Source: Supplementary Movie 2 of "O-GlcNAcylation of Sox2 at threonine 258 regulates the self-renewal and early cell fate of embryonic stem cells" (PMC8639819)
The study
The authors ask what O-GlcNAcylation (attachment of a single sugar) of the transcription factor Sox2 does in mouse embryonic stem cells (ESCs). They change the modified residue threonine 258 to alanine, which cannot carry the sugar, and test self-renewal and differentiation.

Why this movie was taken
It shows E14-Sox2TA/WT cells, E14 mouse ESCs in which CRISPR/Cas9 put the T258A mutation into one endogenous Sox2 allele and left the other wild type. A companion movie (Supplementary Movie 1) shows the parental E14 cells. Cells were seeded at low number (1,000 per well) on gelatin-coated 96-well plates and kept under self-renewal conditions. Imaging on an Operetta system began about 6 h after seeding: bright field, 20x, one image per hour for 60 h. Single panel, no fluorescent marker; grey levels are transmitted-light contrast only. No clock or scale bar is known; the file repeats frames, and its distinct-frame count does not exactly match hourly sampling.

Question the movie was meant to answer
How do cells with one T258A allele grow, and what form do their colonies take, under self-renewal conditions?

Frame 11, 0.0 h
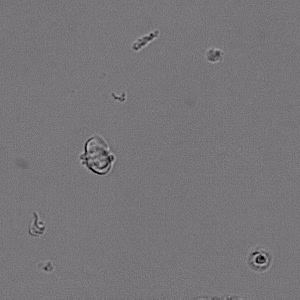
Mouse ESCs renew themselves through a transcription network in which Sox2, usually paired with Oct4 on DNA, keeps pluripotency genes on and lineage genes in check. The network is sensitive to Sox2 dose and activity. The enzyme OGT can attach O-GlcNAc to Sox2, and in these cells the protein from one allele cannot carry the sugar at T258, while the wild-type allele still makes modifiable Sox2. The movie asks whether this mixed pool supports survival, division and normal colony form. In other work, naive ESCs divide roughly twice a day and hold together through E-cadherin, building compact, domed colonies, whereas differentiating cells tend to flatten and scatter.

About 6 h after seeding, the founding stage is under way: a small unit, probably two closely joined cells, sits alone on the gelatin. Its two rounded lobes share a broad contact with small protrusions or blebs at either side, and it has hardly spread. It could be daughters of a recent division or cells that were seeded together; one frame cannot tell. The isolated round body with a dark centre is probably a poorly attached or dying cell, and the small irregular pieces look like cell remnants. Transmitted light shows shape only, so neither Sox2 activity nor pluripotency can be read directly.

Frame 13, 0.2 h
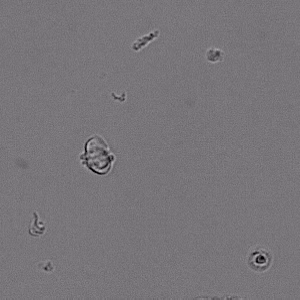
The founding pair shows no change: its two lobes, their shared contact and the small protrusions at its flanks are all exactly as before, and so are the dark-centred round body and the remnants. This is most likely the same hourly exposure repeated in the file, because even small membrane blebs, which in other cells grow and retract within a minute or two, keep their exact form. The stillness therefore says nothing about whether these Sox2 T258A/WT cells are quiescent, poorly attached or slow to divide, and it cannot settle whether the lobes are recent daughters or cells seeded together. The next distinct image, about an hour on, will be the first real test of whether the pair spreads, divides or blebs further.

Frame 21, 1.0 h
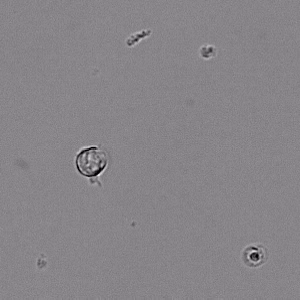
The founding unit has pulled itself into a nearly smooth sphere: the waist between the two lobes and the flanking protrusions are gone, and only a small forked process remains at one edge. Its outlined area is about the same as before, so the unit probably changed shape rather than lost a cell. Cortical actomyosin tension could do this by rounding up one cell, perhaps before mitosis, or, together with E-cadherin adhesion, by compacting two cells; a pair tipped on end would look similar. No clear boundary crosses the mottled interior, so my earlier count of two cells is now uncertain.

The unit has also moved slightly relative to its neighbours, and it still has not spread, so its hold on the gelatin is probably weak. The forked process may be an exploratory protrusion or an attached fragment. The dark-centred body keeps its form, which fits an inactive or dying cell, while two remnants have gone, as loose material would. No division is evident yet.

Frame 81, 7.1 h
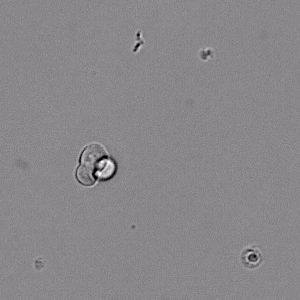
The founding unit has been probing the gelatin without yet keeping hold, and it now shows at least three rounded bodies, so a colony may be starting. Over the first two hours it pushed out short, pointed protrusions in several directions, probably actin-driven sensing of the substrate. A second smooth lobe then emerged beside the rounded one. This supports two cells that had been stacked or compacted at 1.0 h, although a division hidden between hourly images remains possible. The lobes lengthened together into one smooth-edged unit without separating, as E-cadherin adhesion would favour.

In the last hour the remaining protrusions were withdrawn, and two flatter lobes and a bright, strongly refracting sphere appeared in its place. The sphere probably stands taller than its neighbours. It could be a cell rounding for mitosis, a daughter yet to flatten, a large bleb raised by the same contraction, a dying cell being extruded or a floating cell that has landed; its internal bar is too ambiguous to call a metaphase plate. Whether it flattens, divides, is drawn back in or detaches will decide. The dark-centred body remains inert.

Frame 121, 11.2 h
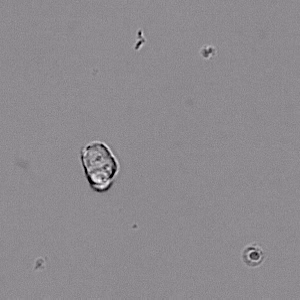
The young colony has drawn its cells together into a compact, smooth-edged oval after several hours of vigorous reshaping. The refractile sphere was gone within about an hour, replaced by a broad, thin lobe beside smaller granular bodies with short processes. The sphere probably flattened or was absorbed into the group, as a cell leaving mitosis or a large bleb drawn back in would do, but detachment cannot be excluded. The cells then swung into an elongated cluster with a ruffled margin and pushed a thin lobe from one end, which was withdrawn in the last hour. Actin-driven spreading probably alternates here with actomyosin contraction, while E-cadherin holds the cells together.

The strongly refracting rim suggests a thicker, taller cluster, but one image cannot show whether that form will last. Such pivoting and retraction mean the grip on the gelatin is still loose. The footprint is close to that at 7.1 h and about one and a half times that of the founder; cell enlargement, flattening or a hidden division could each account for this, and overlapping cells prevent a count, so proliferation remains unproven. T258A/WT cells can evidently stay cohesive and motile.

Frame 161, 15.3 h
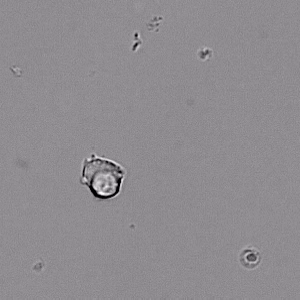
The colony is cycling between spreading and contraction, so the compact oval at 11.2 h was a passing state. The cells first extended short ruffles and a side lobe, then opened a cleft and flattened into two broad lobes that stayed joined, probably by E-cadherin. Round, dark-centred structures became visible in the thinned cells; their size suggests nucleoli, which would place those cells in interphase.

Within the last hour, the lobes drew together and a smooth, refractile sphere appeared against a flatter, granular cell with small marginal protrusions. This may be mitotic rounding, in which cortical actomyosin tightens and adhesions loosen, but a cell contracting or climbing onto its neighbour would look similar. No chromosome plate or furrow is resolved. Two bodies by the next frames would support division; re-spreading as one would not. The footprint widened by about a third as the cells flattened and then fell back to its 11.2 h size, so spreading alone moves it this much and net growth of these T258A/WT cells remains unproven.

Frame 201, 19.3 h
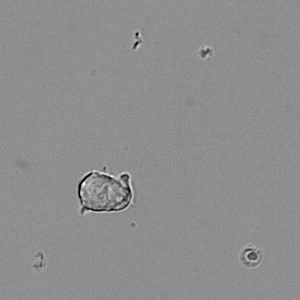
The refractile sphere has re-spread without any visible division, so mitotic rounding now looks less likely than a cell contracting or climbing onto its neighbour. It stayed rounded for more than an hour, long for an ESC mitosis, and already held dark, nucleolus-like bodies as its refraction faded. It then flattened into a broad lobe with similar bodies at its centre, probably an interphase nucleus, since nucleoli normally disassemble in mitosis. A division hidden between images remains possible.

The flattened cells gripped the gelatin briefly, with a ruffled lobe on one side and a pointed, sheet-like process on another, probably built by branched actin. Within about an hour they drew these in and sealed into a smooth oval, leaving a short spike and a newly bulging knob at the edge. E-cadherin adhesion and cortical tension probably smooth this outline and hide the cell boundaries. The oval covers about 40% more gelatin than the contracted stage at 15.3 h and, unlike earlier expansions, has kept that area for two hours after rounding up. Part of this is probably real growth in cell volume or number, but flattening can contribute, so division of these T258A/WT cells remains unproven.

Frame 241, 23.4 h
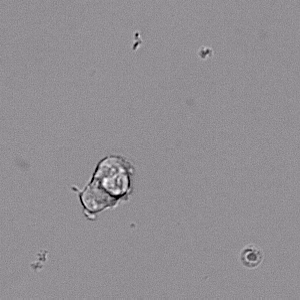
The smooth oval has resolved into at least two bodies, probably cells, stacked and sliding over one another, still joined. The knob at its edge first swelled into a pale, thin lobe on a narrow neck. The lobe was gone within about an hour and showed no clear nucleus, so it was probably a large bleb or a sheet-like protrusion rather than a daughter in cytokinesis. A rounded, mottled cell then overlapped a flatter, smooth body, their contours crossing; with no clear nucleus in view, the flatter body could be a spread cell or another large bleb. The group then bunched up and swung into its present tilted, two-lobed form.

E-cadherin probably keeps the cells together while cortical contraction and weak grip on gelatin let them pivot. The bright, rounded body now overlapping the lower lobe could be a contracting cell, an overlying neighbour or an early mitosis; no chromosome plate or furrow is resolved. The footprint has changed little since 19.3 h but is more than twice that of the founder, about 29 h after seeding, when naive ESCs would usually have divided at least once. That is compatible with hidden divisions, and stacking would conceal still more cells. One cluster cannot tie this to T258A.

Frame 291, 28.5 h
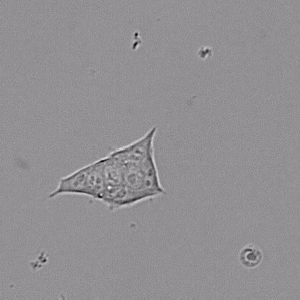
The young colony has gripped the gelatin and flattened into a thin, cohesive sheet, its firmest attachment so far. It first contracted into a rounded stack, then put out a transient pale lobe, probably a bleb, and a thin sheet on one flank. Pointed processes anchored at opposite ends, and the rounded mass spread between them within about two hours. Integrin adhesions probably hold the tips while actomyosin tension pulls the free edges straight or inward between them.

Thinning reveals several groups of dark, nucleolus-like bodies, suggesting perhaps four or more interphase nuclei, so stacking had probably hidden cells made by unseen divisions. Cell borders remain unresolved, and a multinucleate cell is not excluded. The footprint has doubled in five hours, mostly within three, too fast for growth alone. In other work, E14 cells on gelatin bleb and then spread as they leave naive pluripotency (PMC7875115), so this sequence would fit early exit. However, the parental E14 founder in the companion movie also lies flat at this time, so spreading by itself does not show that these T258A/WT cells have left pluripotency.

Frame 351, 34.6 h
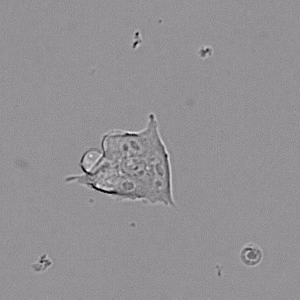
The colony kept spreading for about five hours, then abruptly let go along one flank. While flat, its cells show rounded nuclear outlines with dark nucleoli, probably six or more nuclei by 33.6 h, and faint lines between some of them look like cell borders. This strengthens the case for a multicellular sheet over a multinucleate cell, and suggests these T258A/WT cells have proliferated, though no division was caught. The nuclei also shifted relative to one another, so cells probably rearrange within the sheet. One tip sent out a long process and withdrew it within an hour, while small spikes and ruffles probed other edges.

In the last hour that tip's side recoiled, leaving a thin process, thick refractile margins and a clear, rounded lobe. Weakened adhesions or a surge of actomyosin contraction could drive this. The lobe shows no nucleus, so it is probably a large bleb, although a rounding or dying cell is possible. The opposite edge still holds, making the 28.5 h attachment firm but reversible.

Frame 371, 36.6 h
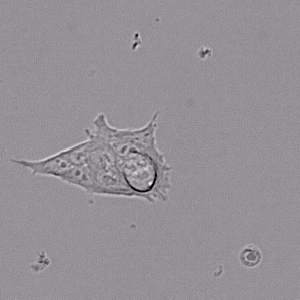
The colony has recovered its lost grip and is now pulling out along the side that recoiled. The clear lobe was gone within an hour, apart from a small refractile blister, as the margin re-spread. This favours a large bleb drawn back in as the cortex reformed, over a dying cell. That side then extended a long, pointed process, probably actin-driven, and nuclei with dark nucleoli now occupy the tapered region behind it, so cell bodies are probably moving in with the protrusion. Meanwhile the opposite flank, which held at 34.6 h, has lost its taut edge and anchored corner and become spiky; adhesion is shifting across the colony.

Within the last hour, one cell near that flank has rounded into a thick, sharply rimmed, mottled oval. This could be mitotic rounding, with neighbours still flat, but a contracting or overlying cell could look alike: no chromosome plate or furrow is resolved. About five interphase nuclei remain visible around it, consistent with the earlier estimate.

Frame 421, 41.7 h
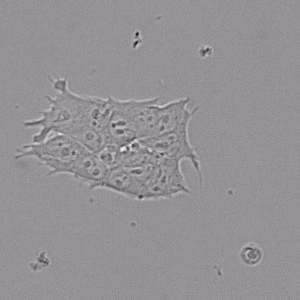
The colony has become a broad, one-cell-thick sheet, and cell number has probably risen. Its footprint has nearly doubled, and about a dozen interphase nuclei with dark nucleoli are now visible, against about six at 33.6 h; thinning may also have exposed nuclei hidden before. The rounded cell at 36.6 h flattened by the next image, leaving a small refractile body, so whether it divided remains unresolved. About an hour later, a central cell showed a smooth, rounded outline and no clear nucleoli, a better mitotic candidate, but I cannot follow it to two daughters.

Cells fanned outward, opening clefts at the margin that later narrowed, while visible borders and shifting nuclei show neighbours rearranging without scattering. Concave edges between pointed tips fit actomyosin tension between integrin anchors. Bright granules at a central junction could be a dying cell's remains or folded membrane. These T258A/WT cells form a flat colony here rather than a dome, but shape alone cannot show differentiation.

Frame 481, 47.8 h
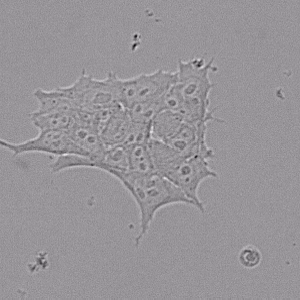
The colony is still growing as a cohesive sheet while one arm repeats the grip-and-recoil cycle. Its cells first pulled toward opposite ends, opening a notch and a gap between two groups that stayed bridged. The gap largely resealed, then the outer arm abruptly recoiled by 46.8 h, with thick refractile margins and a clear, rounded lobe, probably a bleb. Within an hour it had flattened and sent out a long process, again favouring contraction over death. At the opposite corner, a tip reached a loose remnant and carried it inward, as rearward actin flow in an adhesive protrusion would.

Roughly 16–20 nuclei are now visible, against about a dozen, so these T258A/WT cells are probably still proliferating. At 45.8 h, one area held many small nucleolus-like bodies, perhaps nucleoli reforming after mitosis; two or three smooth-outlined cells without clear nucleoli are current mitotic candidates. No division was resolved. The central bright granules faded over several hours, fitting cleared debris or smoothed folds. The colony shows no dome.

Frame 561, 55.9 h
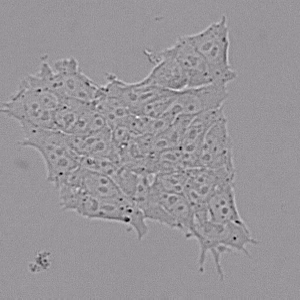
The colony is expanding by proliferation, and its best division candidate yet appears. At one corner, a single interphase nucleus was visible at 48.8 h, then two smooth, refractile bodies sat side by side at 49.8 h, and an hour later two flattened, nucleated cells. This fits late cytokinesis and daughters re-spreading. However, the lower arm recoiled in the same hour, so two neighbours contracting together are not excluded. Roughly 30 or more nuclei are now visible, against 16–20, and the footprint has grown by about three-quarters, levelling off after 53.9 h, so growth no longer rests on flattening alone.

The recoiling arm left a detached fragment, then re-extended. As cells fanned out, gaps opened inside the sheet; one became polygonal and had shrunk to a sliver by 55.9 h, probably as tension outpaced E-cadherin junctions and neighbours then crawled in. A new slit has meanwhile widened beneath the upper arm. Small dense granules have roughly doubled in density since 50 h; they may be vesicles, lipid droplets or ingested cell remains. The arm touched the dark-centred body, whose contents changed before it vanished; dislodgement or engulfment are both possible. The remnant carried inward at 47.8 h came loose again. These T258A/WT cells stay cohesive and flat, which cannot by itself show pluripotency.

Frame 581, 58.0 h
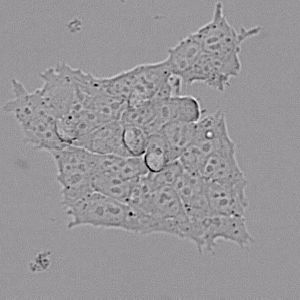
The colony is still one sheet, but its upper part has contracted and partly torn from the rest. By 57.0 h a cleft had opened on one side of the outer arm, leaving it held mainly at the opposite flank, where the slit seen at 55.9 h had almost closed. By 58.0 h the attachment had switched: the first cleft had closed into a smooth, taut margin, while that other flank parted again, leaving the arm on a narrow neck. Actomyosin tension probably outpaced E-cadherin junctions there, at a border already weakened.

Within that last hour, four sharply rimmed lobes appeared: a clear one at the torn edge and three along or near a bright seam crossing the sheet. Their near-simultaneous appearance along stressed borders favours blebs or contracting cells bulging over neighbours. The adjacent central pair could instead be late-division daughters, but no furrow is resolved. Nucleolated interphase cells still fill the sheet, and the footprint is unchanged from 55.9 h to within a few percent, so these T258A/WT cells are mainly remodelling, not visibly expanding.

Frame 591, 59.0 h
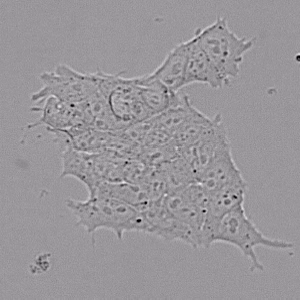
The colony is remodelling rather than visibly expanding. All four sharply rimmed lobes sank back within an hour. The torn margin again carries flat, pointed protrusions, and the central seam has softened into bands of elongated interphase cells. This fits blebs retracting or contracting cells re-spreading. The central pair left no identifiable daughters, weakening the division reading without excluding it.

The arm is still joined through a nucleated neck, its lower margin now a smooth arc, so E-cadherin junctions probably held there. Tension appears to have shifted elsewhere: the flank opposite the arm drew inward with a thick margin, leaving thin strands and fragments that are probably retraction fibres, and a rounded notch opened below it. At the far lower corner, one cell extended two long processes, probably gaining new integrin grip.

A new crescent-rimmed body among the upper cells contains several nucleolus-like spots, which favours a bulging or overlapping interphase cell over mitosis. To the end, this T258A/WT colony stays cohesive, flat and undomed; its pluripotency cannot be read from shape.

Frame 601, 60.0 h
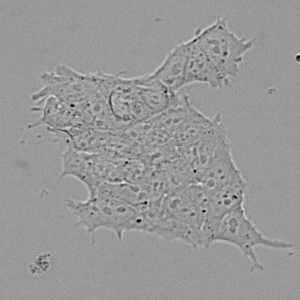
The colony shows no change: every margin spike, retraction fibre, nucleolus and loose fragment is exactly where it was at 59.0 h. This is almost certainly the last hourly exposure repeated, since ruffles and granules in living cells would shift within minutes. The stillness therefore does not mean that the cells have stopped moving or dividing, and it cannot show whether the narrow-necked arm stays attached or whether the crescent-rimmed cell is merely overlapping its neighbours.

The last distinct image thus closes the record. From a small founding unit, these T258A/WT cells have probably proliferated into a flat, undomed sheet of roughly 30 or more nuclei, held together, probably by E-cadherin, through repeated spreading and recoil. The parental E14 colony in the companion movie ends instead as a compact mass with a thick, refractile rim and about a fifth of this footprint. That contrast makes reduced rounding a candidate effect of the unmodifiable Sox2, but one colony of each cannot establish it, and replicate colonies and pluripotency markers are still needed.

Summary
In mouse ESCs, Sox2 helps sustain pluripotency transcription, while adhesion, cortical tension and division shape the colony. These cells mix protein from a wild-type and a T258A allele; transmitted light shows only the resulting behaviour.

From 0 to about 24 h, a small founding unit, possibly two cells, gripped the gelatin weakly, repeatedly spreading, pivoting and bunching into smooth masses such as the 11.2 h oval, while its footprint more than doubled. By 28.5 h it had spread between anchored tips, exposing perhaps four or more nuclei; stacking had probably hidden earlier divisions. Nuclei numbered about six at 33.6 h, a dozen at 41.7 h, 16–20 at 47.8 h and roughly 30 by 55.9 h, so cells were proliferating, though no division was fully resolved. The footprint levelled off after about 54 h.

Margins recoiled near 34.6, 46.8 and 49.8 h, then re-extended. An internal gap opened and had nearly sealed by 55.9 h. From 58 h the upper arm hung on a nucleated neck, yet the colony stayed joined, probably by E-cadherin and actomyosin working against integrin grip.

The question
The movie shows clearly the form of one colony: small and rounded at 11.2 h, then a thin, angular, cohesive sheet at 28.5, 47.8 and 60.0 h, with no lasting dome. Growth is well supported by rising nuclear counts between 33.6 and 55.9 h, although stacking obscures the early count.

The parental E14 movie differs in form. Its founder, about two-thirds the size of this one and probably a single cell, also lay flat from about 21 to 28.5 h. It then contracted, and from about 36 h it was a compact, lobed mass with a thick, refractile rim, ending with about a fifth of the T258A/WT footprint. Flattening is thus common to both; remaining flat is what sets the mutant apart. Nuclei cannot be counted in the thick parental colony, so growth rates cannot be compared. With one colony each and unequal founders, a link to T258A is suggested, not shown.

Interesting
First, proliferation seems uncoupled from doming: counts from 33.6 to 55.9 h imply doubling roughly every 10 h and the footprint every 10–11 h, close to the 11–14 h cycle reported for ESCs in serum and LIF (PMC6541595), while the colony stays flat. Confidence is moderate, since counts are approximate. A nuclear reporter with Nanog, Rex1 and lineage markers, in several mutant and parental clones, would show whether flat cells remain naive.

Second, the parental colony reverses its spreading but the T258A/WT colony does not. In E14 cells on gelatin, spread cells during exit from naive pluripotency have less Nanog than round ones, and spreading follows blebbing and falling membrane tension; yet on laminin or E-cadherin, ESCs spread even in naive medium (PMC7875115). Persistent flatness may therefore mean early exit, stronger substrate grip or weaker cortical tension; which one is a guess. Nanog and Otx2 staining, phospho-ERM and paxillin would separate these.

Third, recoil brought clear, rounded lobes that vanished within about an hour, and one torn gap nearly closed within two hours. Probably contractile surges cause blebs and strain junctions that then recover. Confidence is high for recoil and moderate for blebs. Minute-scale imaging of membrane, myosin and E-cadherin, with ROCK inhibition, would test this and distinguish blebs from rounding cells.

